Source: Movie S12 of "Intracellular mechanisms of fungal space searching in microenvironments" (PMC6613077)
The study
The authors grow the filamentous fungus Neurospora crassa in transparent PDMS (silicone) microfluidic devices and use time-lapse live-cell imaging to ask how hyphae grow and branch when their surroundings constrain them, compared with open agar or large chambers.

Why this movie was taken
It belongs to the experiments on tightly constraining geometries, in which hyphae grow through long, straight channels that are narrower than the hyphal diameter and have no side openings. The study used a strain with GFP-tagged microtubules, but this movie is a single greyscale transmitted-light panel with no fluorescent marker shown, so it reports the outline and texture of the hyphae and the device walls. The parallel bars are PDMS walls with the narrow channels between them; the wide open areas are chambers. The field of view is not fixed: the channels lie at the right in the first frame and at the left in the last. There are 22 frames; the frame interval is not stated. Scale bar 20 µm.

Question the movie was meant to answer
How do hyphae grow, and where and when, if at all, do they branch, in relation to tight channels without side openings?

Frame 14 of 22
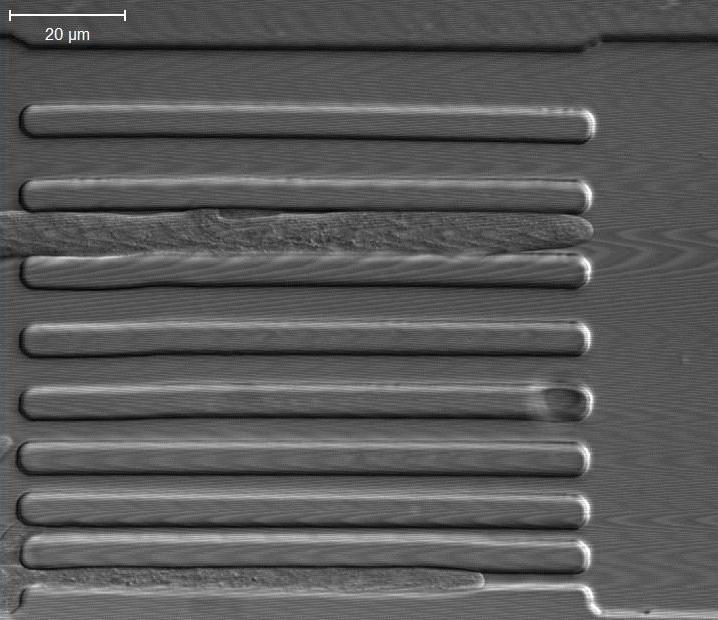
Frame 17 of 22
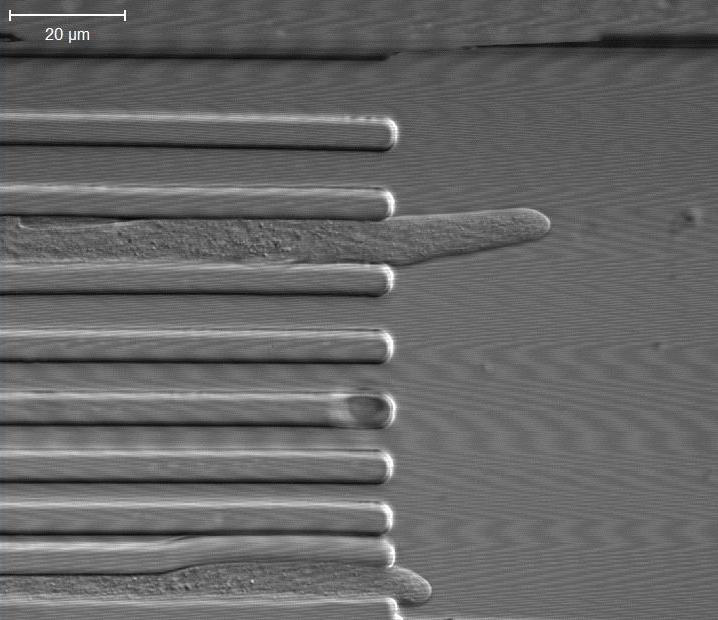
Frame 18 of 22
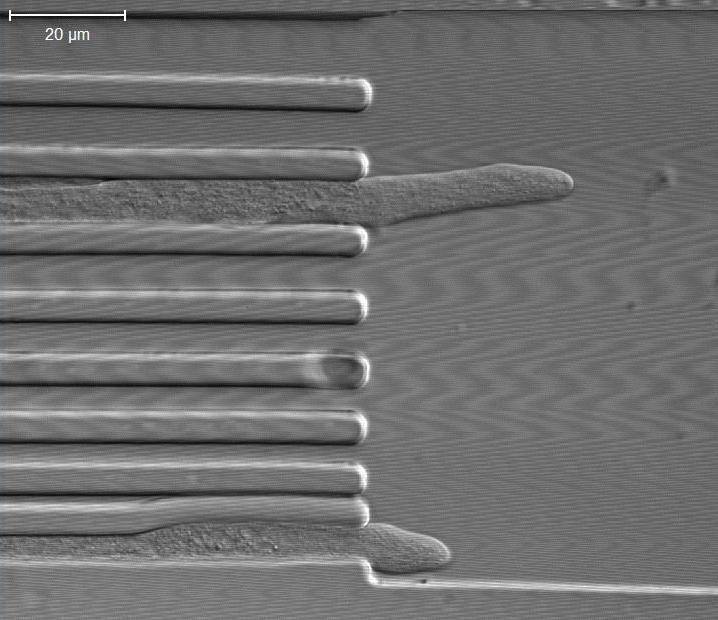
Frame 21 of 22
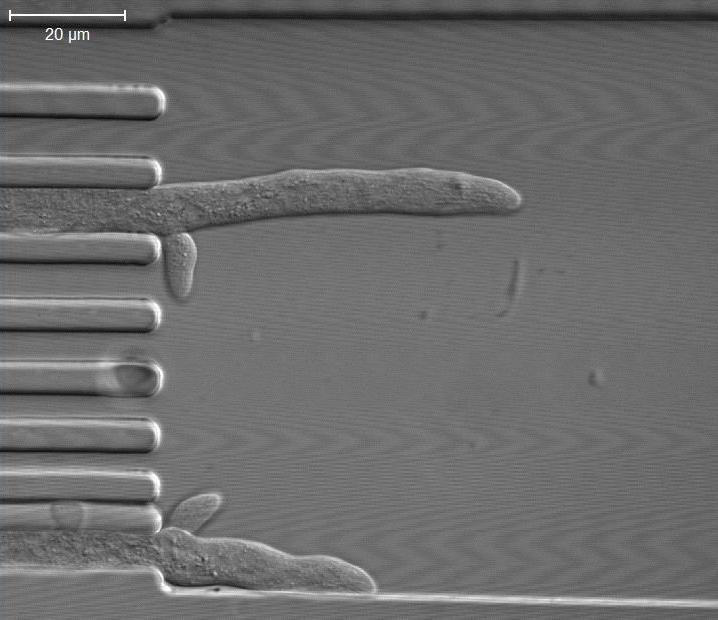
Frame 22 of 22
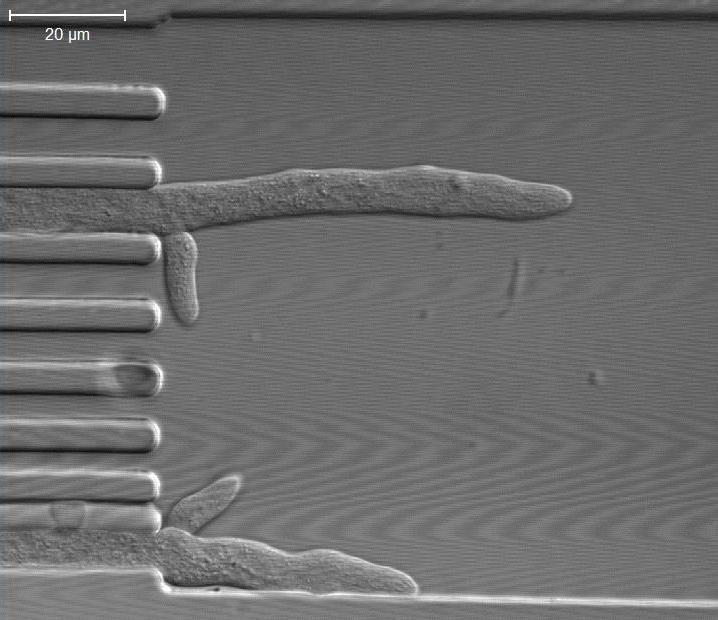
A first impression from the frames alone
Probable lateral outgrowth invading the loosened PDMS pillar. Seen: a small notch at the edge of the lower hypha in frame 19 becomes a rounded outline spanning the pillar by frame 20, widens to about 6 µm, and stays in place without elongating as a tube. It lies in the stretch where the pillar had bowed and shifted. Inference: this may be a branch or wall bulge started inside the channel and squeezed beneath a delaminated pillar. If so, the branching programme is not silent in confinement but lacks space, and branching resumes wherever the wall yields.

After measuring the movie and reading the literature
Possible fungal branch under a loosened wall
In one recorded case, a fungal thread that had pushed a soft channel wall aside gained a rounded outline beneath or within that wall, most likely a short side branch, while ordinary branches were starting outside the channel.

One event is described here, in one of the two hyphae that this movie follows from channel entry to exit. The test that would identify it, a membrane, cytoplasm or polarity marker inside the outline, cannot be run on a greyscale movie.

The lower Neurospora hypha enters a channel nominally 2 µm wide, thickens, and between frames 14 and 17 pushes the adjoining silicone pillar 3.3 µm aside until it meets the next pillar. Supplementary Figure S28 shows this same hypha and bowed pillar, and its time stamps give 48 s per frame.

The outline is real. It is absent in frame 18. In frame 19 a faint cone stands on the hypha's edge, 15-16 µm inside the exit. That frame alone would be weak evidence, but one frame later a sharp outline spans the pillar, and by frame 22 it is 5-6 µm wide with its far end still at the next pillar. Side gradients and intensity range in frames 20-22 are several times background, and difference images show no comparable change in any other pillar.

What it is remains inference. The likeliest reading, about 75%, is a side outgrowth of the hypha, a stalled branch or a plain bulge, pressed beneath a pillar whose bond failed. It starts at the hypha, moves away and is halted by the next obstacle. Movie S8 offers an optical comparison: pale outlines past a PDMS wall that later prove to be labelled hyphae; S9 shows the same at a tip. Both are tips or apical bulges, not flanks. A fluid blister, about 18%, is not excluded: the interior is as smooth as bare pillar and smoother than the parent hypha, and no tube forms. A neighbouring hypha was about 73 µm away.

The first reader's stronger idea, that branching is not silent in confinement and resumes wherever walls yield, is only partly supported. One outgrowth beside one displaced wall fits the paper's rule that branching follows free space; it conflicts only with the legend's wording about closed channels. Its onset lagged most of the pillar's movement and coincided with exit branching, but the pillar was still creeping nearer the exit and peeling from the glass is invisible. The cause is therefore untested. None of the five other movies opened contains the same geometry, so repetition is not testable.

The nearest paper opened is the source itself; Figure S28 ends one frame before the event, and I found no mention of it in the text read. Others did not see N. crassa branch in straight channels. What is left as new is a single flank outgrowth beside a failed wall: a useful caution about this movie, not a general result.

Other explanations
The first reading and rivals 1, 3, 4, 5 sum to 100%. 1) Fluid-filled peeling blister between pillar and glass: about 18%. For: smooth interior indistinguishable from pillar, no tube, pillar displaced. Against: starts as a narrow cone at the hypha, sharp sides, base narrower than middle, appears 3-4 frames after most of the pillar movement. Not excluded. 2) Unpolarised turgor bulge: included in the 75% above, about 25%. For: blunt, only widens. Against: rapid crossing of the pillar. 3) Another hypha entering the neighbouring channel: about 3%. Tip advanced about 3 µm from frame 15 to 16 and was about 73 µm away in frame 16; the outline starts on the other side. 4) Moulding defect or debris, like the blob in another pillar: about 2%; that blob is unchanged in frames 14-22. 5) Compression, moire or registration: about 2%; the outline persists across two stage positions.

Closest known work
PMC6613077 (source, opened): nearest. Same hypha and pillar in Fig. S28; branches occur where lateral space is available; tips penetrate PDMS walls (S8, S9). Left as new: one side outgrowth from the flank of a hypha in a channel without designed openings, next to a displaced pillar. PMC7481688 (opened, passages): N. crassa not seen to branch in straight microchannels, T. helicus did; no yielding wall found. PMC8092280 (opened, passages): N. crassa stalls or swells in 1-µm PDMS channels and branches after exit; no under-wall branching found. PMC12109565 (opened, passages): same-field navigation study, no such case found in the passages. Held 2011 (SI ref. 7) was not read and may contain one.

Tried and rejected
Interior texture as proof of cytoplasm: failed, bare pillar gives similar values. Vertical kymograph for a leading edge: no clear edge in frame 19. Local-SD scan of all pillars: weak because of moire. Searching other pillars for similar new outlines: none in difference maps. Blob in another pillar as a growing blister: rejected, static. Neighbouring hypha as source: rejected on distance. Not done: displacement of the pillars beside the upper hypha was not measured, so the upper hypha is only a visual comparison.

